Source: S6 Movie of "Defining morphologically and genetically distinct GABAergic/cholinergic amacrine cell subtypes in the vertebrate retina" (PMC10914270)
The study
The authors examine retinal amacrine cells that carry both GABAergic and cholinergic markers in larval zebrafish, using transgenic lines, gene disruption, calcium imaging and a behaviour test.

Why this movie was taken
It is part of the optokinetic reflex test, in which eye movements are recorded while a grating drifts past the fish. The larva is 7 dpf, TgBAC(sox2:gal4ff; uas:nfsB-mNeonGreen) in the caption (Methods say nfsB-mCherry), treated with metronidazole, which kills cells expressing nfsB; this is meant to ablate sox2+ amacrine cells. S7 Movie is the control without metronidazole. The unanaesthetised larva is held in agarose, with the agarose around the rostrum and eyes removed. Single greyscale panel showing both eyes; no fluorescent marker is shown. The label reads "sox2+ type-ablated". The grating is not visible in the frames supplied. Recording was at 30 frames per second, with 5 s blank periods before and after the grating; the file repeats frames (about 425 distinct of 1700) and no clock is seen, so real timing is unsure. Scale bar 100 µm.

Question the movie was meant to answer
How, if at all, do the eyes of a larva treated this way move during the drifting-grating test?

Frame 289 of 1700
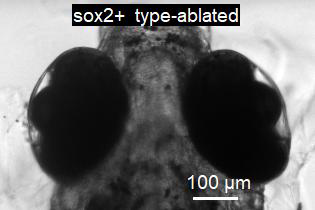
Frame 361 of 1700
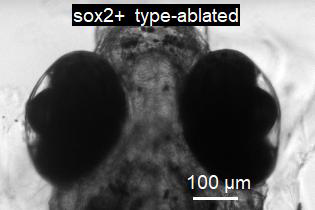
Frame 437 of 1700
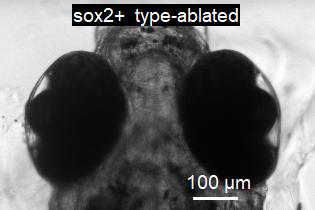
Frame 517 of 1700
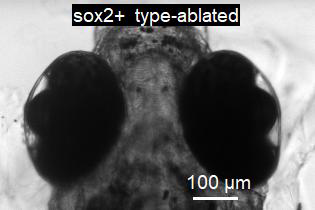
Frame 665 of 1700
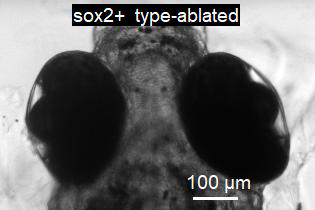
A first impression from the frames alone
Slow following, fast resets and three regular reversals persist in the larva labelled sox2+ ablated. Seen: both eyes turn slowly in the same rotational sense, flip back quickly, and change slow direction near frames 555, 870 and 1185, about 315 file frames apart, with a still start. Established: ablating starburst amacrine cells in mammals abolishes the optokinetic reflex. Inference: if the ablation worked, zebrafish compute or relay horizontal motion without needing these cells, or other amacrine cells substitute. Neither the ablation nor the grating can be seen.

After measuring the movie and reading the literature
Treated fish still follows moving stripes
One fish larva, treated to kill one type of retinal cell thought to help detect motion, still turns its eyes on the timetable of the moving stripes and flicks them back, as the paper itself reports for such fish; whether the cells were really gone in this larva is not shown.

First, what could not be tested: no file shows the sox2+ cells of this larva, the grating, or a second ablated fish. The movie can show how this animal moved, not why.

Larval zebrafish stabilise their view by turning both eyes with a moving scene and flicking them back. The first reader saw this persist in a larva treated to kill sox2+ amacrine cells, the presumed starburst equivalents. In 1 of 1 such movie, it does.

I followed each eye's long axis. In the opening blank both eyes are still, drifting no more than 0.03 deg/s. From about frame 240-250 they turn together (correlation 0.86). The image-right eye's slow velocity alternates in 4 of 4 blocks: +8.0, -4.8, +10.3, -5.2 deg/s. There are 11-13 resets, median about 18 deg in the image-right eye. All 3 reversals are found, near 551-557, 845-860 and 1181-1184. Fig 5M's blank, four alternating blocks and blank explain the timetable.

The other three reflex movies also show following, but only S5 in all four blocks. S7, this line's untreated control, fades in the second half; S4 is weak. The timing fit is poorer in all three, and S4 and S5 contain movements during blanks. The treated larva makes more resets than its S7 control, against the group average; with one fish each this shows only that the example pair does not illustrate the deficit.

The inference is partly supported. Persistence in this larva, and in the paper's group of 25, argues against an absolute need for a full set of these cells. It does not show independence. The group makes fewer saccades (about 0.45 vs 0.58 Hz, Fig 5N). Ablation leaves about 3 of 16 cells per field on average (S6J). The second cholinergic type is spared, sox2+ brain neurons were not excluded, and the control received no drug. Mechanism is untested.

The finding is already in print: saccade frequency was 'not completely eliminated' and amplitude was unchanged, citing these movies. A reviewer called the effect modest and asked for slow-phase gain. The accompanying primer suggests zebrafish direction selectivity may not come mainly from starburst cells.

One small lead remains: the treated larva reverses 0-51 frames after the two controls. The absence of a stimulus clock, S7's later fitted onset and S4's inconsistent timing speak against it. An ordinary, already reported residual reflex is the best reading.

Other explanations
1. Spontaneous scanning or tracking artefact: about 3%. Against: still initial blank, 3 of 3 reversals on schedule, conjugate eyes, resets visible by eye. For: spontaneous jumps do occur in blanks of S4 and S5.
The next four are guesses about why the reflex persists (one main cause each); the movie tests none of them.
2. Incomplete ablation: about 35%. For: S6J leaves about 3 of 16 cells per field; this larva's count is not shown. Against: S6B pictures near-total loss.
3. Remaining retinal direction selectivity (bhlhe22+ or other cells) suffices: about 45%. For: the bhlhe22+ type is spared; only 28.8% (sox2+) and 7.8% (bhlhe22+) of ROIs are direction-selective (Fig 5); a reviewer and the primer draw a similar inference. Against: sox2 ablation does reduce saccade frequency.
4. Direction recomputed centrally: about 10%; no evidence here.
5. Mislabelled or poorly treated larva: about 10%. Caption and Methods disagree on the fluorophore, and this larva outperforms the S7 control.
Separately, the group reduction might come from sox2+ brain neurons (the authors cannot rule it out) or from metronidazole itself: the stated control received no drug.

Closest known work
Nearest: PMC10914270 (source, opened): same experiment, same finding (reflex persists, reduced). Nothing is left as new in the observation; only my per-movie numbers are added.
PMC10903858 (primer, opened): says zebrafish retinal direction selectivity may not come primarily from starburst or even cholinergic cells. Same inference, drawn from weak dendritic selectivity, not from eye movements.
PMC10023158 (passages opened): cites Yoshida 2001 for dependence of mammalian direction-selective cells on starburst inhibition. I did not find Yoshida 2001 itself, so loss of the mammalian reflex after ablation rests on established knowledge.
PMC8334359 (passages): pretectum essential for zebrafish OKR; the returned passages show no amacrine ablation.
PMC3154962 (passages): celsr3 mutant lacks OKR, with an inner-retina GABA defect and a brain contribution; different lesion, opposite outcome.
PMC8233042 (passages): slow phase, saccades and yoked eyes in normal larvae.
PMC6377229 (abstract only): mammalian direction selectivity survives loss of starburst dendritic selectivity; the cells remain.

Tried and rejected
Polar lens-template tracking (a check returned no output) jumped between two matches in the main movie (correlation with long-axis angle 0.84 and 0.50); its numbers are not used. A threshold of 45 merged eye and head in S4, S5 and S7; a lower threshold in a restricted region fixed most of it, but S4 and the image-left traces stay noisy, so their reset counts are rough, and the main movie (threshold 45) and the others (30) were measured with different masks. Frame repeats could not be resolved at every-third-frame sampling. Steps near frame 70 in several files were left out. Left-right speed differences in the main movie were not pursued: controls give no consistent pattern. A shared clock across movies was not established: best-fit half-periods were 310 (main), 310-315 (S5), 245-260 (S7) and 245-270 (S4).

